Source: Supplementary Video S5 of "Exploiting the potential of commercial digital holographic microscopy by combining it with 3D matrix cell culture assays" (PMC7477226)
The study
The authors test whether a commercial digital holographic microscope (HoloMonitor M4) and its software can image and measure cultured cells in Matrigel, using monolayers, wound assays and suspension cells.

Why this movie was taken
It is the classical wound migration assay, run in parallel with an invasion assay in which the gap is covered by 50% Matrigel. Human U2OS cells were mixed with 1% Matrigel and seeded in a two-chamber silicone insert; removing it left a cell-free gap between two cell patches. Here the gap has no gel layer, only medium with 0.2% Matrigel. Imaging is label-free, with a 20x objective, every 15 min for 26 h; playback is 12 frames per second. One field is shown as a tilted 3D view. Height and colour report optical thickness, from black (0 µm) through cyan and yellow to white (22 µm on the printed bar). No clock or lateral scale bar is visible; the full field is about 500 x 500 µm.

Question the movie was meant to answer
How do cells bordering a gap without a gel covering behave over about a day, and what are their shape and thickness?

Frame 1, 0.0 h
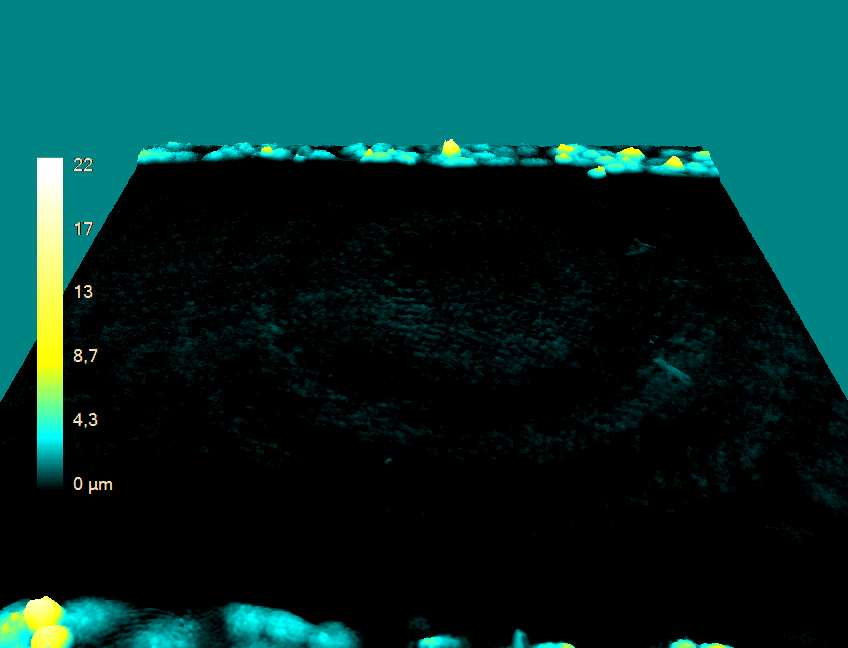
Two patches of human U2OS osteosarcoma cells face each other across bare substrate, held apart until now by the wall of a silicone insert. Lifting the insert frees the border cells without cutting them, so what is being tested is mainly release from confinement rather than a response to injury. In other work, U2OS cells in this situation push actin-driven lamellipodia into free space, grip matrix through integrins and pull the rear forward by myosin contraction. As cells of mesenchymal origin, they often hold together only loosely. With just dilute Matrigel in the medium, no gel should block their path, so the experiment asks how they advance and how thick they are while doing so.

At the start, migration has barely begun, if at all. The far patch is crowded and ends in a fairly straight border, still the imprint of the insert, while the near patch shows only a few border cells. Most cells are attached and spread, at roughly 3–5 µm optical thickness. A few taller, compact cells exceed about 9 µm; these are probably rounded for division, loosely attached or dying, which one frame cannot separate. The gap holds no recognisable cells; its faint texture is near-zero phase background.

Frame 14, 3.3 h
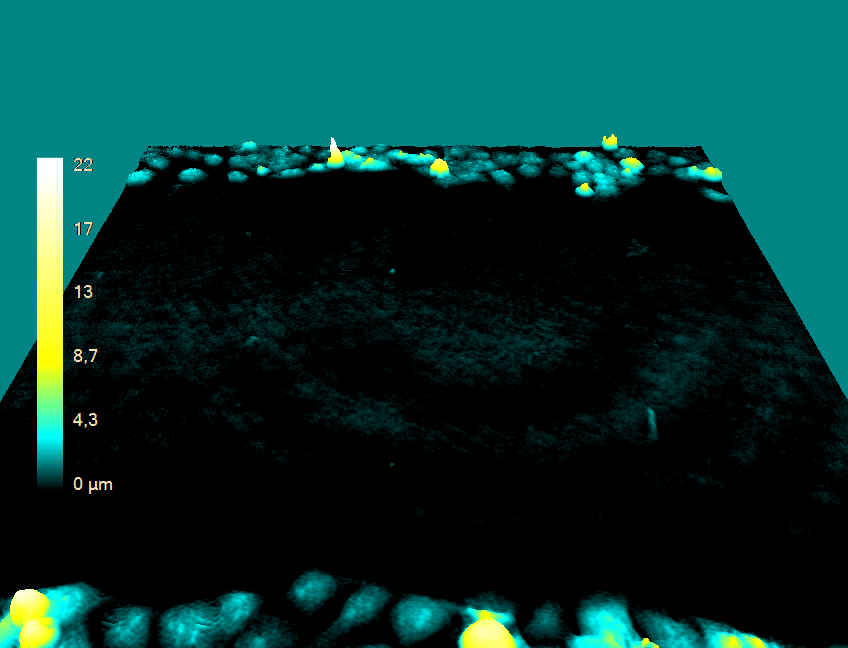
The border cells have begun to move into the free space, and both patches are loosening as they go. From the near side, a row of separate cells has come into view since about 1–1.5 h. At the far side the once straight border has become ragged, with dark gaps opening between cells and a small group ahead of the rest. The two fronts advance toward each other, so this is migration rather than sample drift.

Division has already begun too. One flat near-side border cell thickens to a smooth dome at 2.0–2.3 h, is two bodies at 2.6 h and two low, touching cells by 2.8 h, a sequence that fits mitosis with quick re-spreading.

Many of the advancing cells are now only about 2–4 µm in optical thickness, thickest at the middle. They have probably flattened as actin-driven protrusions and new adhesions spread them, though lamellipodia are not resolved here. The gaps between them fit weak cell–cell adhesion rather than a tight sheet.

The tall near-side pair has stayed tall throughout, which makes ordinary mitotic rounding, usually about an hour, less likely than poor attachment or death. Most of the gap is still empty.

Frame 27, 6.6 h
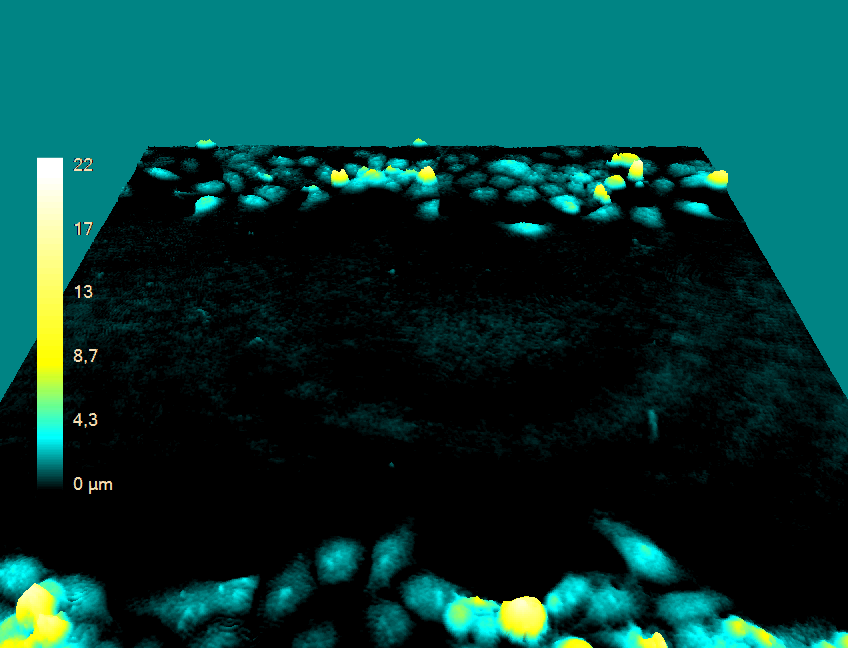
Both patches keep advancing, but their border cells behave as individuals rather than as a sheet. On the near side a second row now follows the leaders, so the movement reaches beyond the first row. At the far side the front has become deeper and more scattered, with a flat, elongated cell ahead of it, while the stretch beside some tall cells lags.

One near-side cell shows how loose the coupling is. It broke from the border by about 4.3 h, trailing or extending a thin sheet at 5.1 h, and became compact, about 4–5 µm thick. It then turned sideways and slightly back, and is now stretched and thinner, with a pointed process toward the gap. That process could be a new protrusion or an unretracted tail. Such turning probably reflects shifting Rac-driven protrusion and myosin contraction, with no neighbours to hold its direction.

The near-side tall cluster persists, but not all of it is static. A cell on its gapward side rounds by 5.1–5.4 h, becomes two-lobed at 5.6 h and flattens by 6.1 h, probably a division. Most of the gap remains open.

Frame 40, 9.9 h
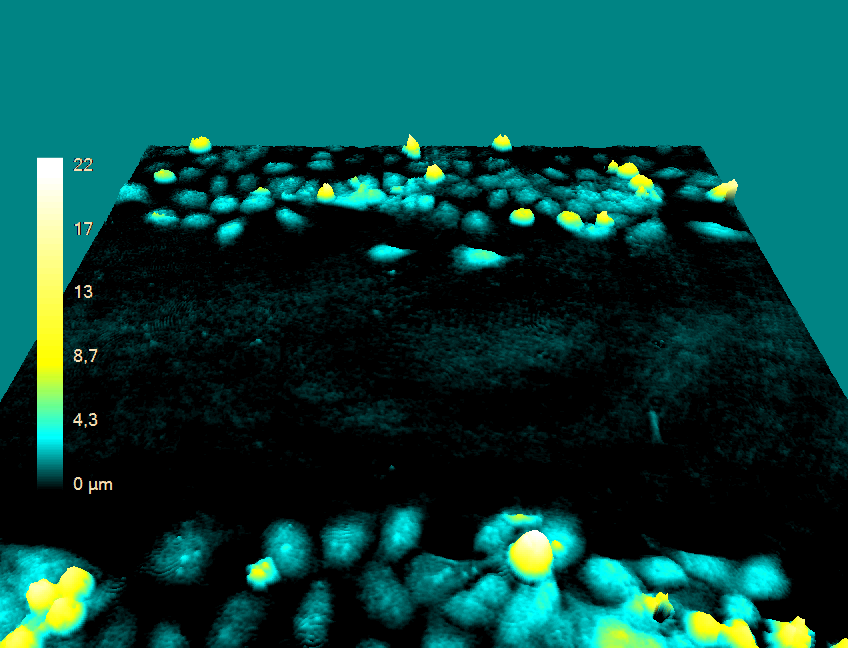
A near-side border cell pauses migration to divide, so the patches fill the gap partly by proliferation. The stretched cell that turned sideways earlier pulls in its pointed process and becomes a compact body more than 8.7 µm thick by 7.6 h. It stays compact at 8.2–8.4 h, is two bodies at 8.7 h, and by 8.9–9.4 h these are low, neighbouring cells. At the far border another cell rounds by 7.6 h, is two bodies at 8.2 h and a low pair at 8.7 h. Brief thickening, splitting and re-flattening fits mitosis, not death. In other cells, adhesion disassembly (PMC9106588), actomyosin tension and hydrostatic pressure (PMC4696517) drive this rounding; chromosomes are not visible here.

At the far side, the earlier leader stalls until about 8.2 h, then moves ahead. A second cell, from the formerly lagging stretch, joins it. The leader points into the gap at 9.2–9.4 h while its companion lies obliquely, and both lie more sideways by 9.9 h, so their advance is intermittent and weakly directed.

The persistent tall near-side body moves forward with flat cells around it, probably carried by them. Most of the gap remains open.

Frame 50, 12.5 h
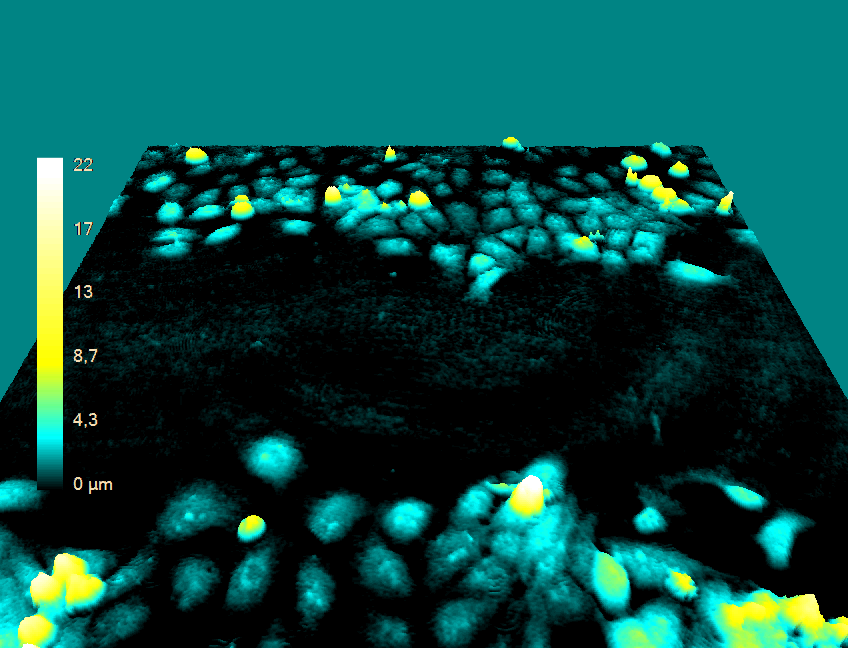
The border cells now loosen further on the near side, while on the far side the patch catches up with its scouts, helped by division. The far-side leader is still flat at 10.5 h, compact and above 8.7 µm at 10.7–11.2 h, and replaced by two low, touching cells at 11.7 h. One then stretches into the gap. This roughly one-hour cycle fits mitosis, with the daughters probably rebuilding integrin adhesions and protrusions. A cell in the border behind it, round at 9.9–10.2 h, is two bodies at 10.5 h and a low pair by 11.0 h. Followers close in as angular, touching cells, so contact here comes from crowding as much as adhesion.

On the near side, one cell elongates, surges ahead between about 11.2 and 12.0 h, then becomes rounder, only about 4 µm thick. Two others leave their neighbours by 11.7 h; one has a thin curved sheet, probably lamella. Cells around the tall body fan forward, and a strand to a neighbour stretches, then fades by 12.5 h, probably as adhesions give way to contractile pull. The gap narrows but remains open.

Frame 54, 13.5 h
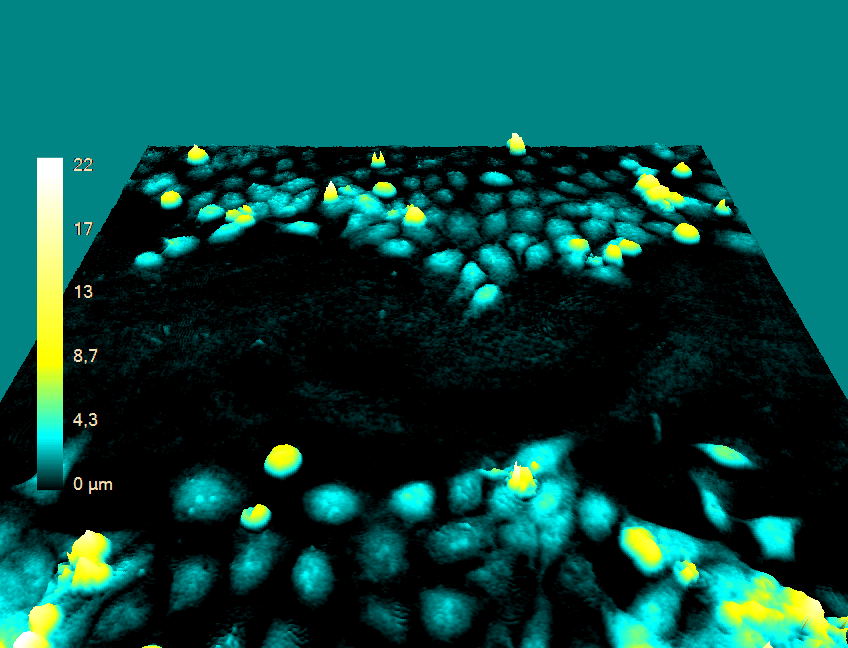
Cell division now overlaps with migration at both borders. On the far side, one border cell rounds by 13.0 h and is two bodies at 13.5 h, and another is two bodies at 13.3 h. The flat sideways scout is replaced between 13.0 and 13.3 h by a thick round cell slightly farther back, probably the same cell releasing its adhesions to enter mitosis.

On the near side, the leader that had surged ahead, flat until 13.0 h, is round and thick from 13.3 h, probably entering mitosis too. Beside the tall body's cluster, an elongated cell rounds to more than 8.7 µm by 12.7 h and looks waisted at 13.3 h, but is one thick body at 13.5 h. Cytokinesis is possible, but no separate daughters are seen.

The loose near-side cells keep reshaping: one withdraws its curved sheet and becomes a spindle, while its neighbour elongates, so their protrusions are short-lived. Another cell separates from the cluster, whose front cell widens toward the gap.

The tall body looks smaller and ragged. That could mean blebbing or death, but steep, thick bodies are also where phase reconstruction fails. The gap remains open.

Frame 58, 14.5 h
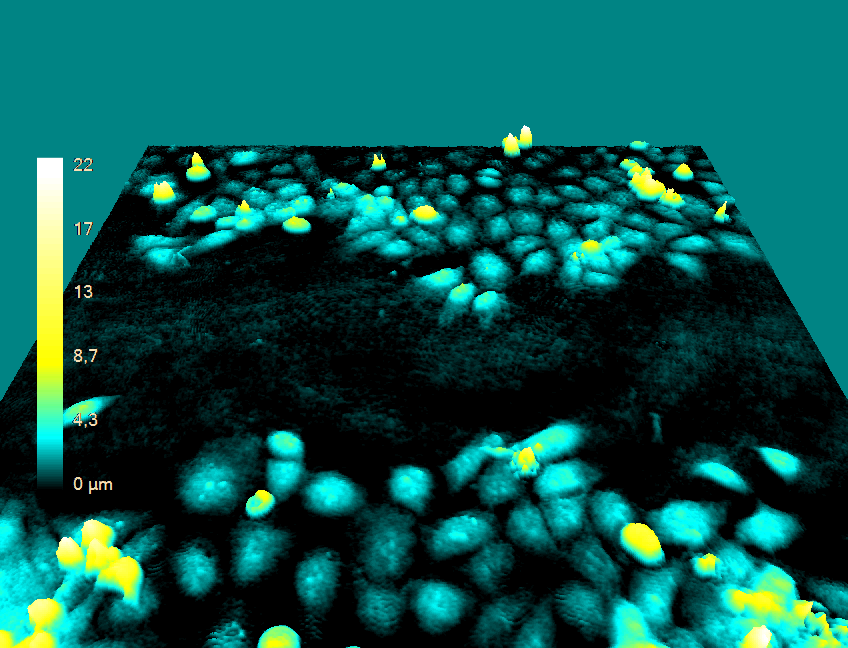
The leading near-side cell completes division, and the division itself helps fill the gap. The thick, round leader becomes two tall bodies, one ahead of the other, at 13.8 h, and two low, touching cells by 14.0 h. This fast split and re-flattening fits cytokinesis followed by integrin-based spreading; the cleavage happens to lie so that one daughter starts closer to the opposite patch. On the far side, the scout that had rounded is also two bodies at 13.8 h and low by 14.0 h, so mitosis both stalls and multiplies the foremost cells of both borders.

The waisted near-side cell does not divide: it stays single, elongated to 14.3 h and rounder, still thick, by 14.5 h. Mitotic delay, failed cleavage or poor attachment could each hold it so.

Around the tall body, flat cells separate along visible dark seams, while the body loses its measured peak; whether it has really thinned is unclear, because its phase signal is broken up. The loose near-side spindles drift mostly sideways, one stretching by 14.3 h and then shortening, consistent with protrusion followed by rear retraction. On the far side, followers draw level with the most advanced scout, which barely moves. The gap stays open.

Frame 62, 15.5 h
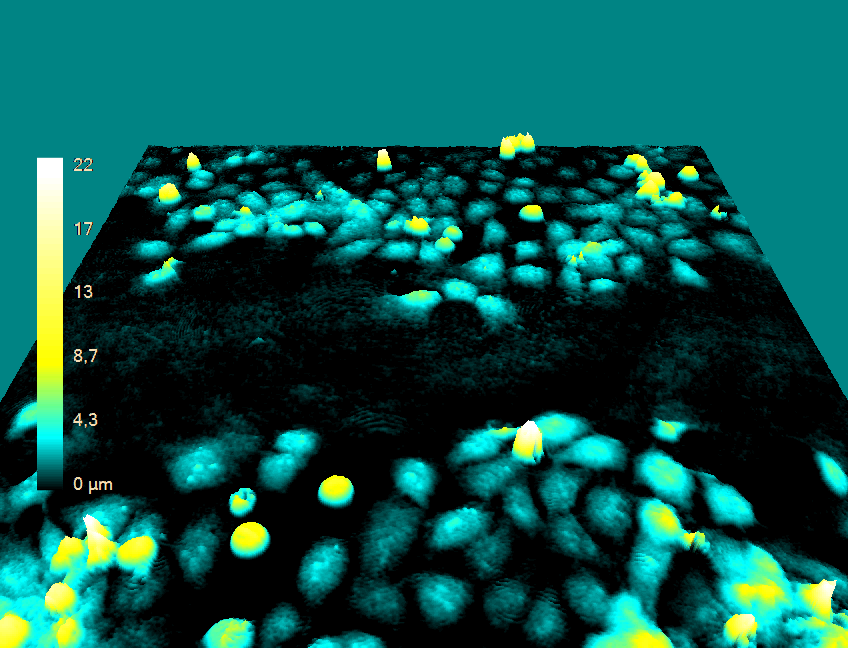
Division draws on cells of both borders at once, while migration continues cell by cell. On the near side, two flat border cells become round and exceed 8.7 µm between 15.0 and 15.3 h, probably entering mitosis by releasing adhesions and tightening cortical actomyosin. Behind the far-side scouts, a cell round since 14.5–14.8 h is two bodies at 15.3 h, and a second, round by 15.0 h, gives way to two small adjoining bodies at 15.5 h, consistent with cytokinesis.

The thick near-side cell that had stayed single does so to 15.3 h, then flattens at 15.5 h with no clear daughters. Failed division or delayed attachment fits better than completed cytokinesis.

The two loose spindles part: one becomes triangular, then moves gapward and compacts behind a thin sheet, probably a lamella; the other drifts sideways. Far-side scouts also spread apart, suggesting weak adhesion. The tall body abruptly regains a peak near 22 µm at 15.5 h; a jump that fast is more likely a change in phase reconstruction than regrowth, so height alone cannot tell whether it is alive. The gap remains open.

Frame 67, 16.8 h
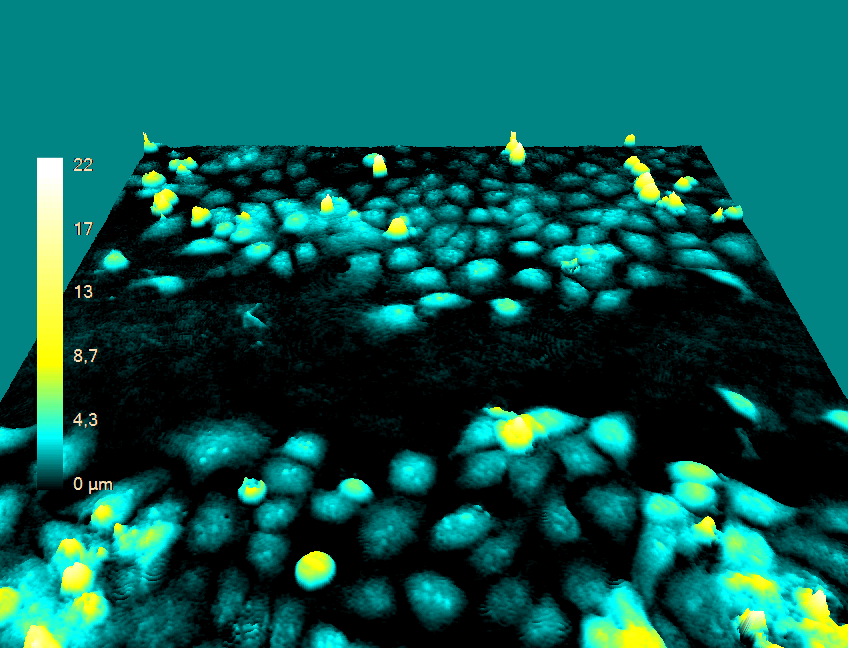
Three near-side cells complete mitosis in this interval, so proliferation is adding cells behind the near front. Of the two that rounded around 15.0–15.3 h, one is two bodies by 15.8 h and the other by 16.3 h, confirming the earlier mitotic reading. A flat border cell shows the whole cycle: it rounds above 8.7 µm by 15.8 h, stays round to 16.3 h, splits at 16.6 h, and its touching daughters are already lower at 16.8 h. Actomyosin cleavage, followed by cortical relaxation and renewed integrin adhesion, would explain this order. Another cell farther back rounds by 16.6 h, probably entering mitosis.

Ahead of the dividing border cell, the loose triangular cell moves gapward and stretches into a spindle. A thin strip lies behind it from 16.3 h, perhaps a retraction fibre or a barely detectable lamella. The far-side scouts mainly reshape and spread apart, one stretching sideways and then shortening, with little net advance. The gap remains open.

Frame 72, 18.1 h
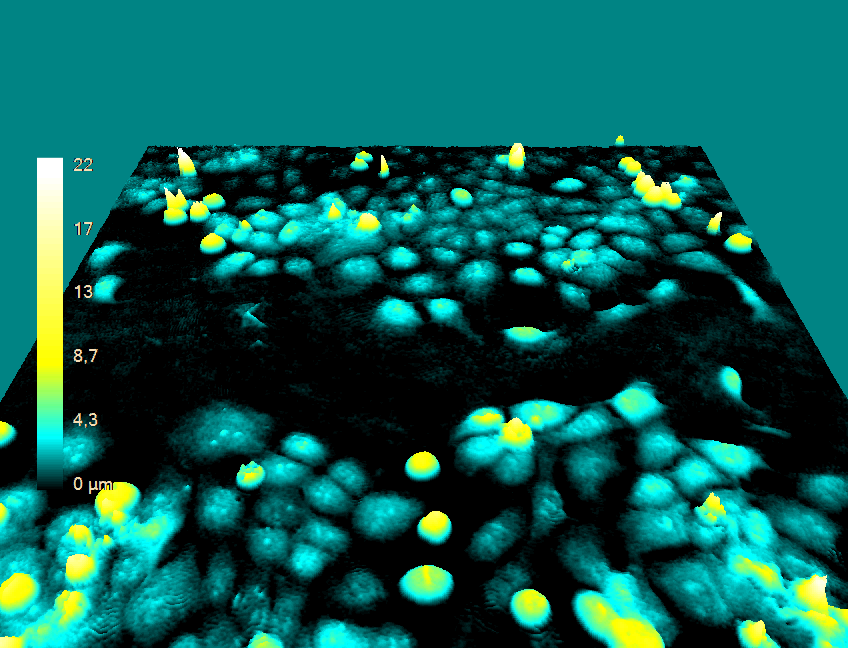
Mitosis is pulling several near-side cells out of migration at once, while leaders on both sides narrow the gap. The cell that had rounded by 16.6 h is two low, touching bodies at 17.3 h, confirming that division, and its daughters then flatten. Two other cells round by 17.1 h but remain single and thick to 18.1 h, so their outcome is open; two more thicken by then, probably entering mitosis too.

The daughters born at the border around 16.6 h spread into angular cells and move apart, one gapward, probably as they rebuild integrin adhesions and protrusions. Ahead, the front cell of the tall-body cluster advances while a follower stretches behind it.

Opposite, one scout moves clearly into the gap, lying sideways at about 5–6 µm; behind it, another thins into a spindle. This breaks the earlier stalling. The loose near-side spindle drifts sideways, then turns back and compacts by 17.8 h, then trails a thin tail, probably incomplete rear retraction.

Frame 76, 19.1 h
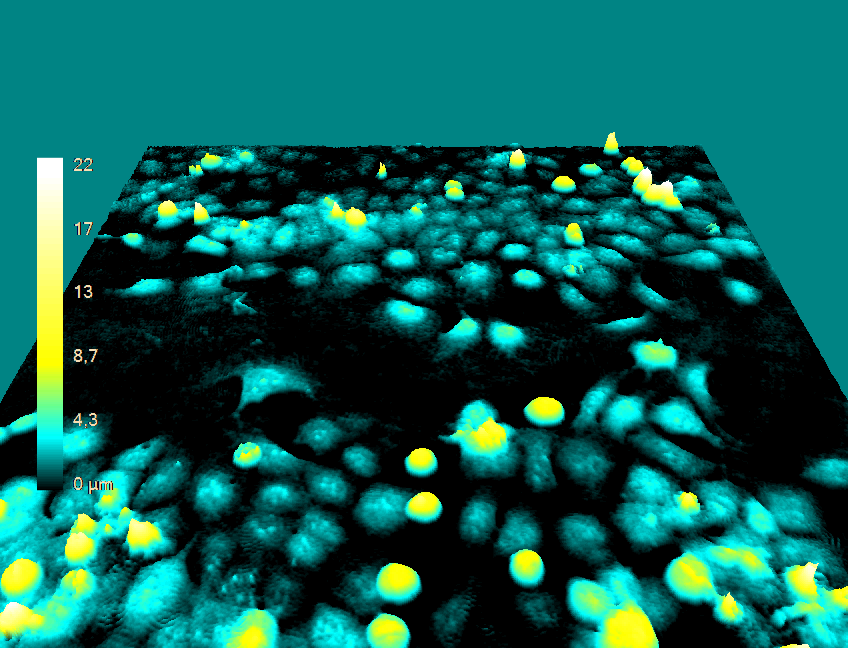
Near-side border cells break forward singly, while one appears to leave migration for mitosis. A broad, flat cell moves gapward, fastest after 18.9 h, and by 19.1 h has an inward-curved rear and a dark space behind it; actin-driven protrusion has probably outpaced its followers while actomyosin tension pulls the rear taut between adhesions. Another leader leaves its row by 18.4 h and nears the opposite scouts, staying compact at roughly 5–6 µm, so advancing does not require extreme flattening. The loose spindle comes alongside it. At the tall-body cluster, the front cell separates, thickens at 18.9 h and is round above 8.7 µm by 19.1 h, probably entering mitosis.

Of the persistently round cells behind, one turns irregular at 18.6 h, appears as a row of small bodies at 18.9 h, then is a single round body again. Violent blebbing or aborted cleavage could explain this; phase error may exaggerate it. Its round neighbour still has not divided.

Opposite, the lead scout stalls as a follower stretches gapward and draws level. The gap narrows but remains open.

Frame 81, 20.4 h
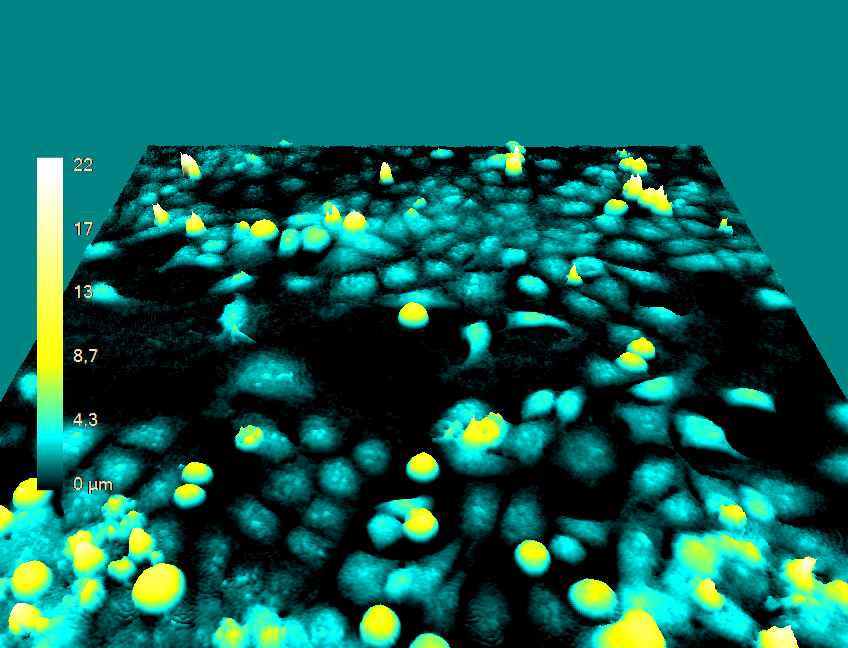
The near border is now dividing heavily, and one division carries a daughter almost up to the opposite front. The compact near-side leader exceeds 8.7 µm by 19.9 h and is two bodies by 20.4 h, one nearly touching a far-side scout. The cell that had rounded beside the tall body's cluster splits by 19.6 h and its daughters then flatten, confirming mitosis. Farther back, another cell rounds, splits and re-flattens between 19.4 and 20.1 h, faster than its persistently round neighbour, which may be arrested or poorly attached. Two more round cells become pairs, one by 19.6 h and the other by 20.4 h.

The broad, flat leader stops surging: its curved rear fills out by 19.9 h, probably as taut rear adhesions release, and it spreads nearly in place. Opposite, one scout rounds by 20.1 h, probably entering mitosis, two others turn and elongate, and a fourth moves gapward with a pointed process. The gap nearly closes on one side but stays open elsewhere.

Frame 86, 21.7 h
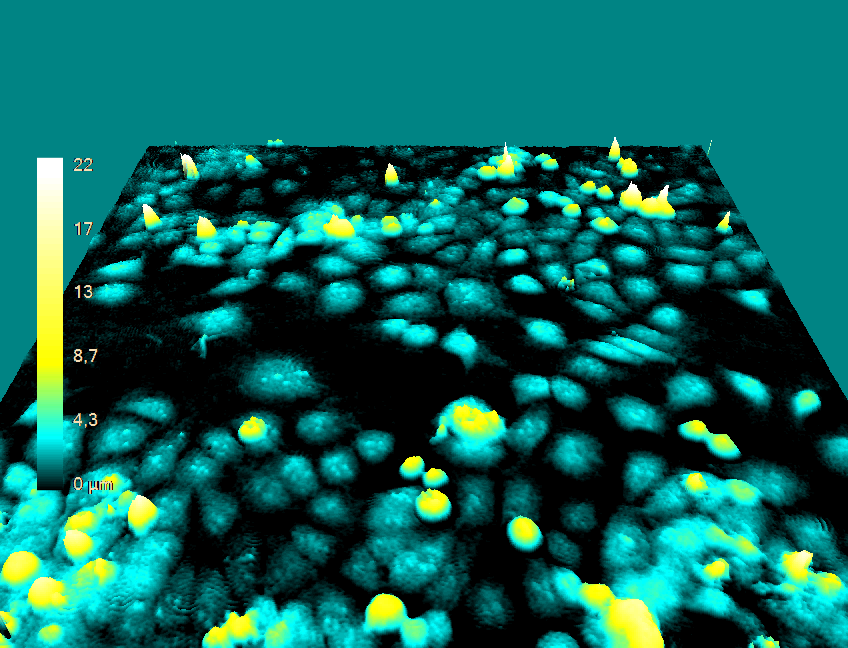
Division at the fronts now feeds directly into contact between the two patches. The near-side leader's daughters, tall at 20.4 h, are already low and elongated by 20.6 h, and then settle as parallel spindles pressed against a neighbour among the far-side scouts. The opposing cells do not retract or turn away. Crowding with shared alignment probably explains this, though stable junctions cannot be seen.

The far-side scout that had rounded splits at 20.6 h and is a low, touching pair by 20.9 h, confirming mitosis. On the near side, an angular spindle rounds above 8.7 µm at 20.9 h, elongates at 21.4 h, and by 21.7 h is two bodies joined by a narrow neck, as expected of late cytokinesis. A cell that had stayed round and in place since about 18.1 h also splits by 21.7 h, so some rounding that lasts over three hours is slow mitosis. Two round cells behind it stay single, consistent with delay, arrest or poor attachment.

The broad, flat leader hardly advances, and one scout shortens while another becomes triangular. The remaining opening therefore persists.

